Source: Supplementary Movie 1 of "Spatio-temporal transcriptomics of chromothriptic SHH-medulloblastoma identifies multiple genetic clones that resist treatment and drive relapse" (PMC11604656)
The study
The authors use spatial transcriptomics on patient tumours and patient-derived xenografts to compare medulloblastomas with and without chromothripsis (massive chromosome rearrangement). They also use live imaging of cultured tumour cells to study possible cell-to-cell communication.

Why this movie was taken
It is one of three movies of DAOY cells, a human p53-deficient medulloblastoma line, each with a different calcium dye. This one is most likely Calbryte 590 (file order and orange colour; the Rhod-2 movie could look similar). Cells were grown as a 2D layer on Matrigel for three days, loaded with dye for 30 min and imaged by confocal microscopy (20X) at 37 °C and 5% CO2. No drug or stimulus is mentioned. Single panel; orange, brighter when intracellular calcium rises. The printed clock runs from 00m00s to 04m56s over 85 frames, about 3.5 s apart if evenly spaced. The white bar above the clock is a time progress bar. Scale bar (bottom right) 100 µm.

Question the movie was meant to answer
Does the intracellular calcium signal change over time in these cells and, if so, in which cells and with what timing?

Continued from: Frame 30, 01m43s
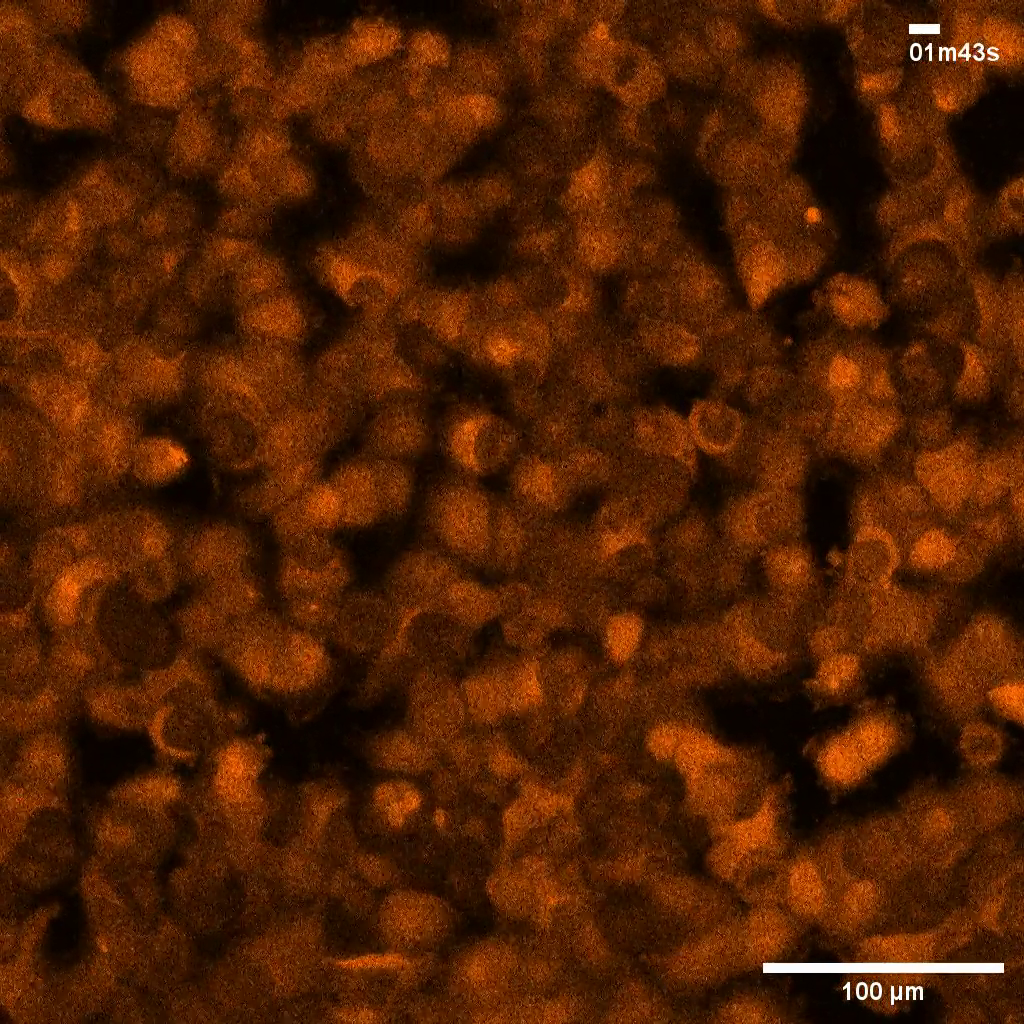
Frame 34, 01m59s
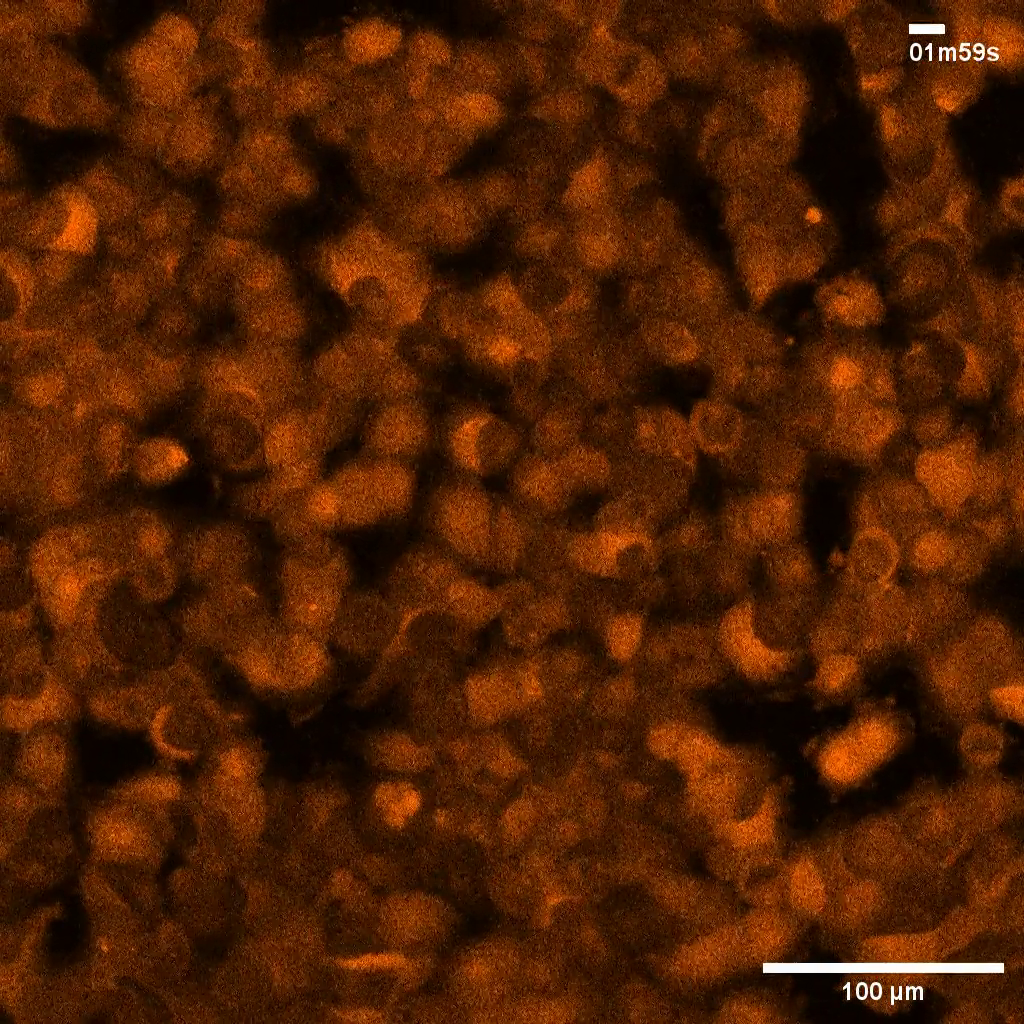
DAOY cells are starting new transients at separate sites, and one may show calcium spreading within a single cell. Beside the upper-left gap, signal is concentrated at one side of a cell at 103 s, widens by 107 s and fills a broad area by 111 s, curving around a dark round area. Spread over roughly 30 µm in 8 s would fit calcium-triggered release passing from one IP3-receptor cluster to the next, though closely packed neighbours could be firing in turn. A second cell, about 120 µm away toward the left edge, climbs from 111 s and is still high at 119 s, with no wave linking the two.

The cell beyond the slot-shaped gap dims as a neighbour about 30 µm away brightens; either relay or coincidence would fit. Along the lower-right gap, the possible relay weakens without spreading outward. Just above that gap, a bright crescent forms by 119 s beside an emerging dark round area, so reshaping or focus could contribute.

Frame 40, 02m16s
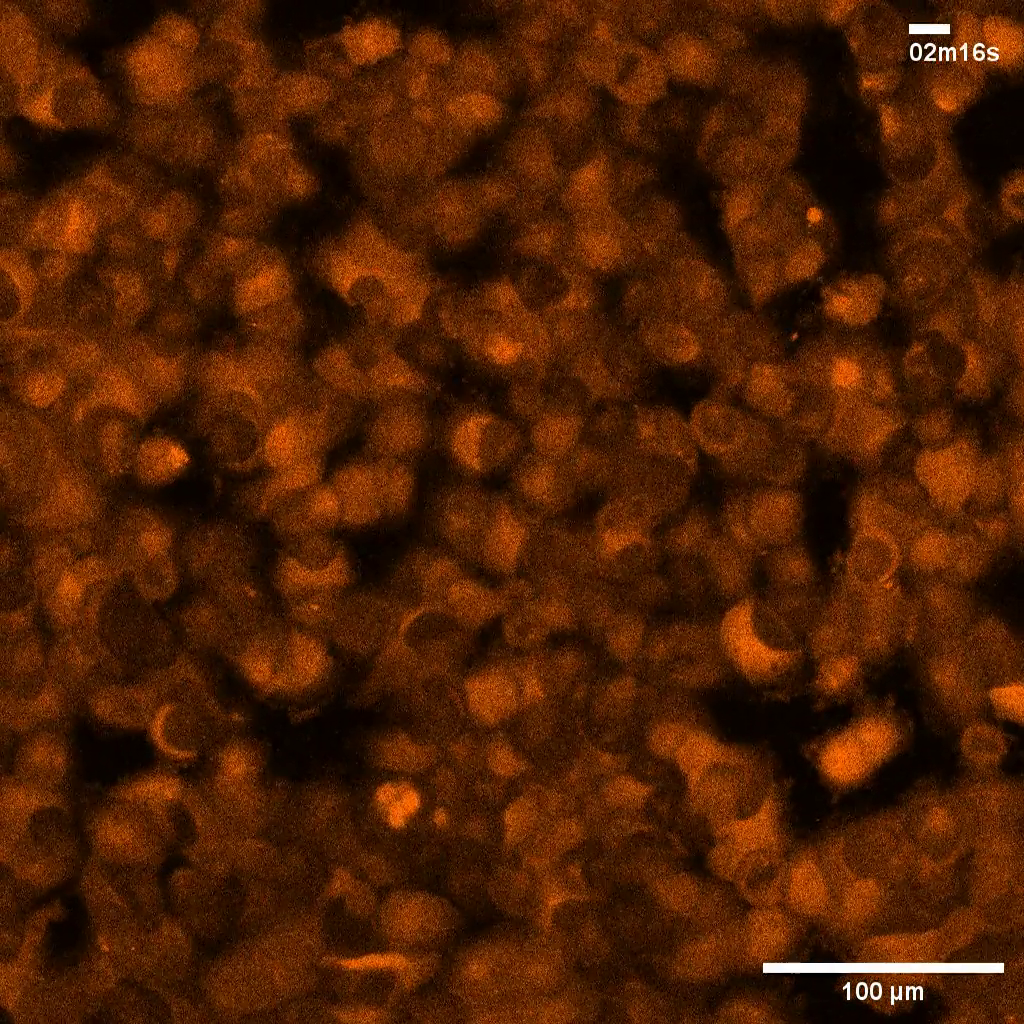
DAOY cells are clearing calcium after some of their longer transients while other cells begin new ones. The small cell below and right of the layer's centre, bright since 90 s, declines steadily and reaches its surroundings by 134–136 s. It stayed above half of its peak rise for about 35 s, so release or entry held off the pumps for that time. The cell toward the left edge loses only part of its rise.

The clearest new rise is a cell left of the lower-left gap, which nearly doubles its signal by 122 s and fades by about 134 s. The crescent above the large lower-right gap also peaks at 122 s. Left of centre, a cell brightens most clearly at 126 s and then partly declines. A second, roughly 65 µm away, stands out by 130 s, as does the cell near the foot of the long upper-right gap that first lit at 24 s. No advancing front connects them.

The lobed cell in the lower layer, whose outline had smoothed, now shows three distinct lobes. This fits reversible blebbing or stress, though focus could contribute. Another cell becomes saddle-shaped around a dark round area, so its brighter rim may reflect squeezed cytoplasm more than a calcium rise.

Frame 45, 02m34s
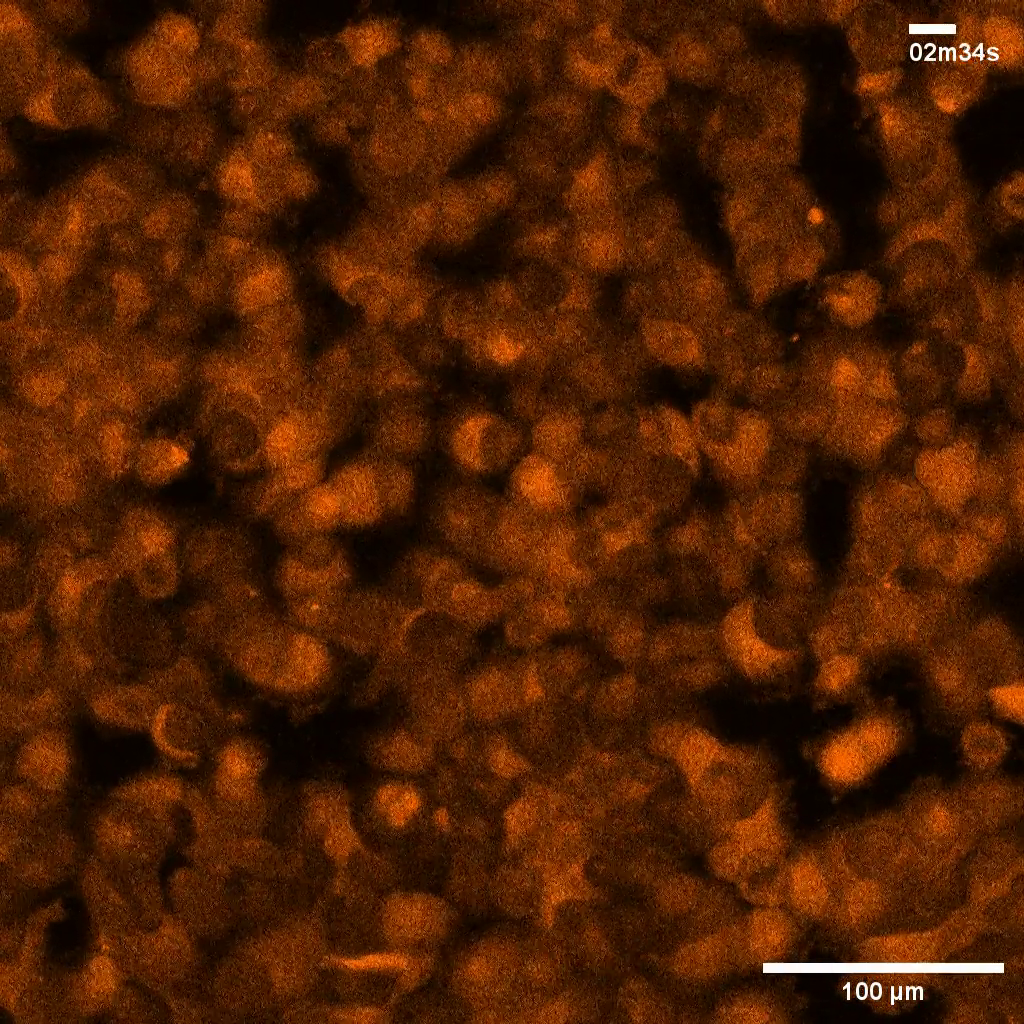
DAOY cells keep starting brief and sustained calcium transients at separate sites, and one now fires twice in quick succession. Right of centre, the curved cell that peaked at 64 s flashes at 141 s, is mostly down by 145–151 s and is bright again at 154 s. A repeat within about 13 s means that its release can restart before its stores have had long to refill.

Near the layer's centre, a rounded cell rises by 149 s and strengthens to 154 s, when a diffuse area just below it, up to about 30 µm away, also brightens. Gap junctions or released ATP could carry calcium signalling outward, but independent firing or a small focus shift remains possible. An upper-left cell about 175 µm away also rises by 149 s, yet is already declining at 154 s, with no front between the two.

Near the lower-left corner, the neighbour that flashed at 71 s is bright at 141 s and has lost about half of that rise by 145 s. The compact cell just below centre fades again by 145 s, completing another transient.

The lobed cell's three lobes merge again, supporting repeated reshaping such as blebbing, although focus could contribute. The saddle-shaped cell's rim also softens as its notch fills, so its earlier brightness may have been largely shape.

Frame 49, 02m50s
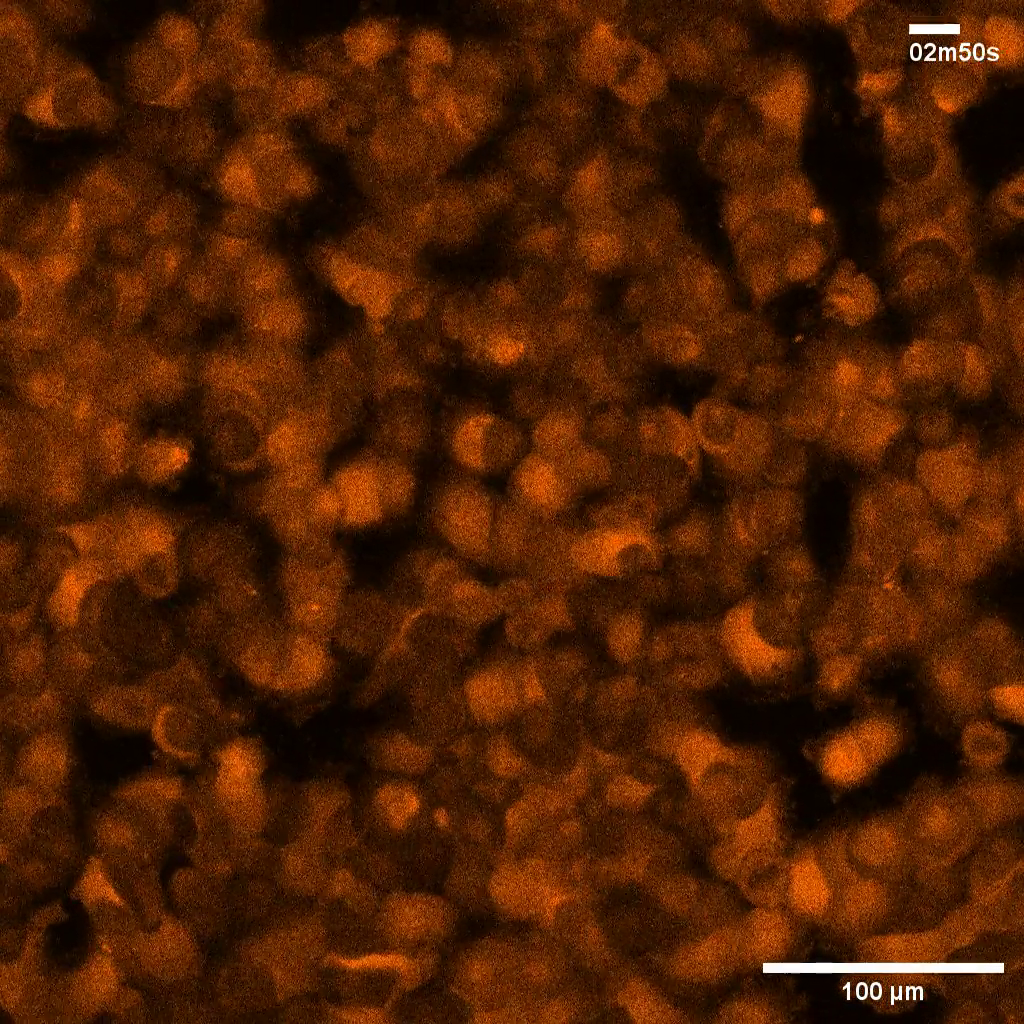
DAOY cells keep firing on separate schedules, and a second cell near the lower-left corner now takes its turn. The cell that fired at 56 s starts to rise at 154 s and peaks at 156 s, about 100 s after its first transient; it is a different cell from the neighbour, about 35 µm away, that flashed at 141 s. As before, it drops by about half at 160 s, then holds a plateau and is still raised at 170 s, so the same shape of response recurs in the same cell. The two neighbours have also changed order, since this cell led at 56–71 s, which weakens the case for a fixed relay. A cell about 100 µm away, below the lower-left gap, rises at 160 s and is still high at 170 s.

Right of centre, the broad cell that fired at 79 s rises again at 156–160 s, a few seconds after its curved neighbour, as in their first sequence. The possible spread near the centre is less convincing. The diffuse area fades, and by 170 s cells on either side, roughly 25–40 µm away, have brightened. A slow relay could do this, but no continuous front links them, and one curves around a newly sharp dark area, so reshaping or focus may contribute. On the left, signal rises at 164 s and broadens by 170 s.

The round cell at the foot of the long upper-right gap becomes lobed from 156 s, probably blebbing, without a clear matching calcium surge.

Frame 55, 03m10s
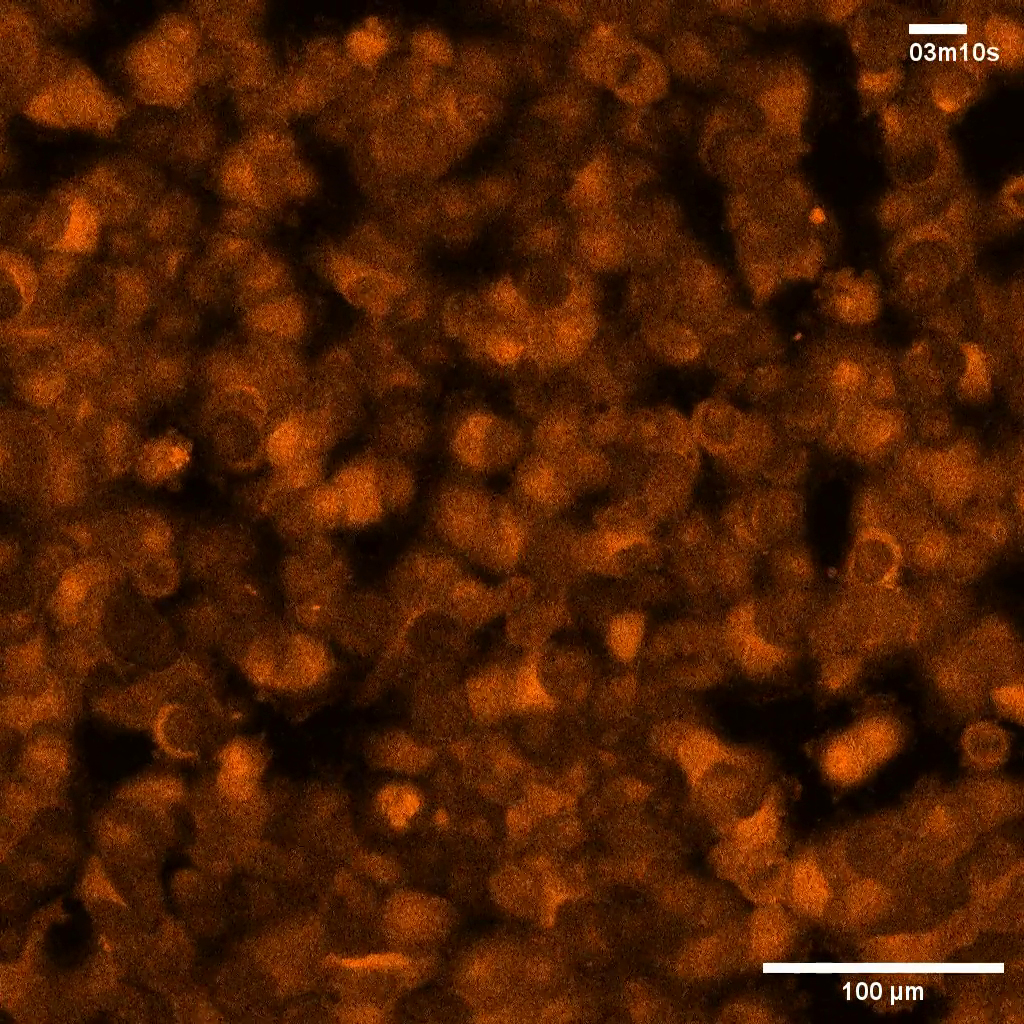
DAOY cells start several new calcium transients at staggered times, still without a wave crossing the layer, and many are repeats. The small cell below and right of the centre, active from 86–90 s, brightens by 170–171 s, is strongest around 175–177 s and stays raised at 190 s, about 85 s after its previous rise. The wedge-shaped cell about 45 µm away rises at 181–185 s. A relay is possible, but in their previous round the wedge-shaped cell peaked first, at 86 s, so the order has reversed and independent firing fits better. A dark round area emerges beside it, so squeezed cytoplasm may add to its brightness.

The upper-left cell that peaked at 28, 56 and about 119 s rises sharply again by 185 s. Left of the centre, a cell that was bright at the start builds slowly from about 150 s, peaks near 175–181 s and is declining by 190 s. Above the centre, signal appears at 185 s and curves around another dark area by 190 s. This fits spread within or between cells, or reshaping.

The left-hand signal from 164–170 s has cleared. The cell curving around its dark area has dimmed as that area softens, supporting a shape or focus contribution. The round cell at the gap's foot remains lobed, so its blebbing persists without a sustained calcium surge.

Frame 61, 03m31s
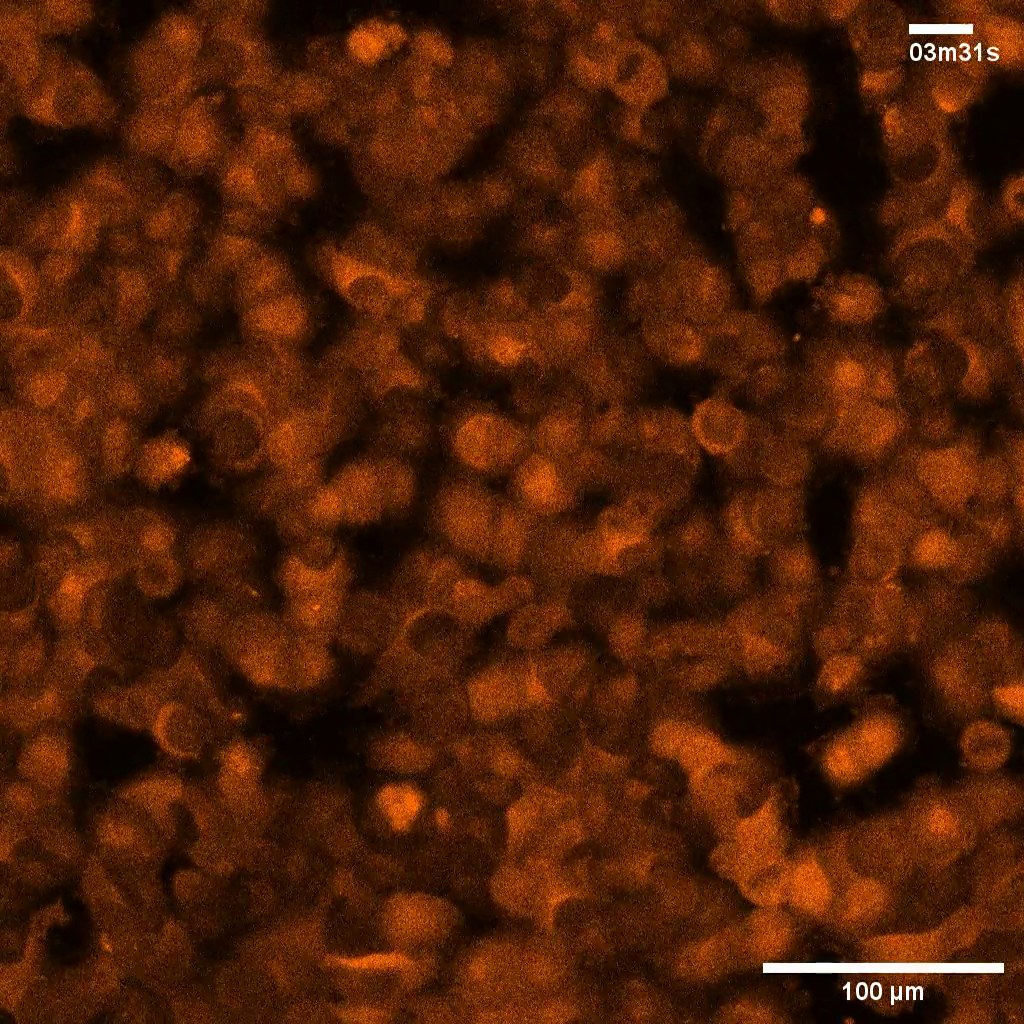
DAOY cells are repeating their own signalling patterns rather than passing on one shared wave. The small cell below and right of the centre weakens by 205–207 s and is close to its surroundings by 213 s. Its second raised phase therefore lasts about 35 s, similar to its first, supporting a cell-specific balance of release or entry against pumping. The upper-left cell loses only part of its rise by 194 s, is still raised at 205 s and nears its resting level after 211 s. The signal above the centre also fades gradually.

New rises are staggered. Right of the slot-shaped gap, the cell that switched on at 90 s does so again at 194–196 s and stays raised for longer, as the ring about 25 µm away disappears, so focus or reshaping may contribute to both. A rounded cell near the centre strengthens at 196–200 s and stays high. Its neighbour fills a formerly dark half, which may also be a shape change. Left of centre, another cell rises from 205 s and is brightest at 211 s beneath an emerging dark round area, where squeezed cytoplasm could add to the signal.

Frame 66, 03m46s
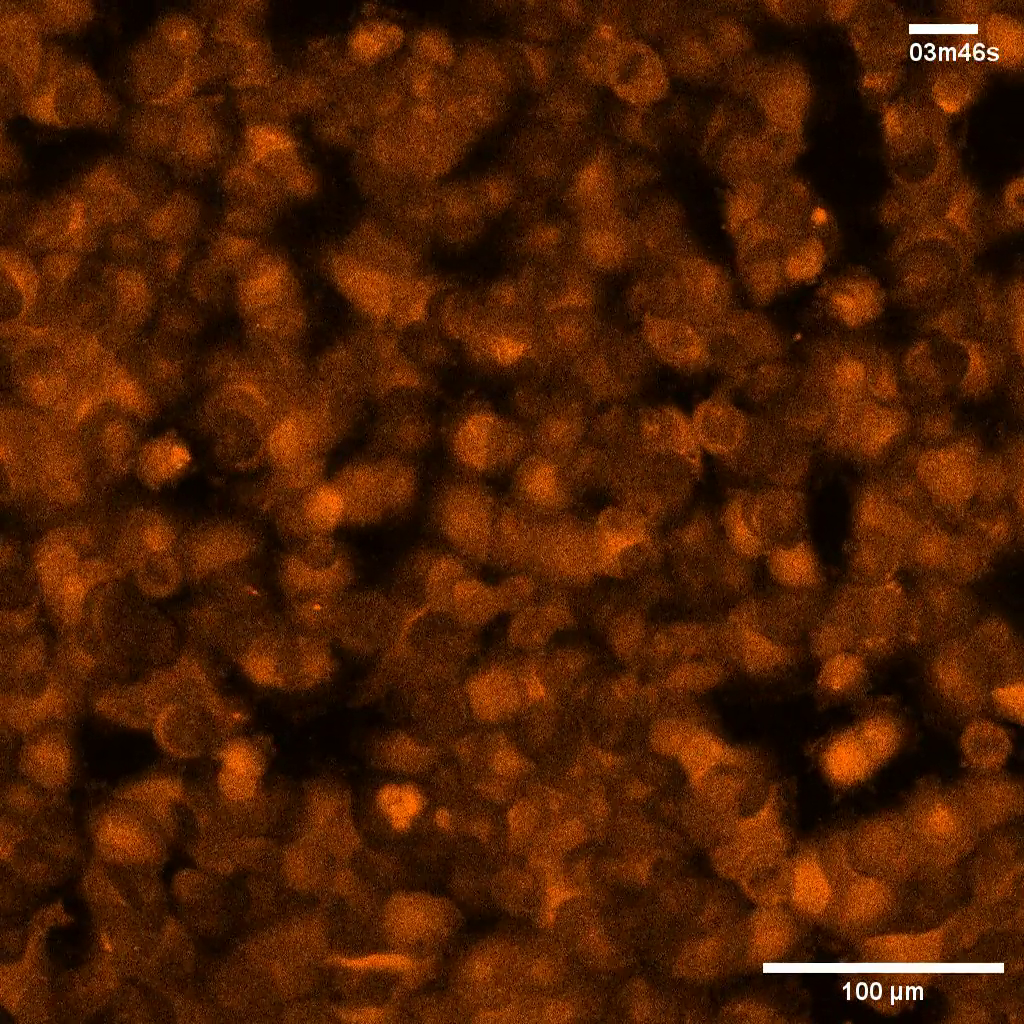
DAOY cells continue to hand activity from one site to another without a shared front, as some clear calcium while others begin to raise it. The left-of-centre cell that peaked at 211 s has faded by 221 s, about 10–15 s after its rise began, fitting pump-driven clearance. A compact cell about 30 µm away strengthens from 221 s and is brightest at 226 s. A slow relay is possible, but the cells around the pair do not rise in order, so independent firing fits equally well.

Another cell, beside the irregular gap about 115 µm from that compact cell, climbs over the same seconds. A cell next to the long upper-right gap rises by 221 s and stays high, and one at the lower end of the slot-shaped gap stands out by 226 s, perhaps the early signaller there firing again.

The upper-left cell also brightens from 221 s, but a dark round area emerges beneath it. Elsewhere, two dark areas fill in, so reshaping or focus may contribute.

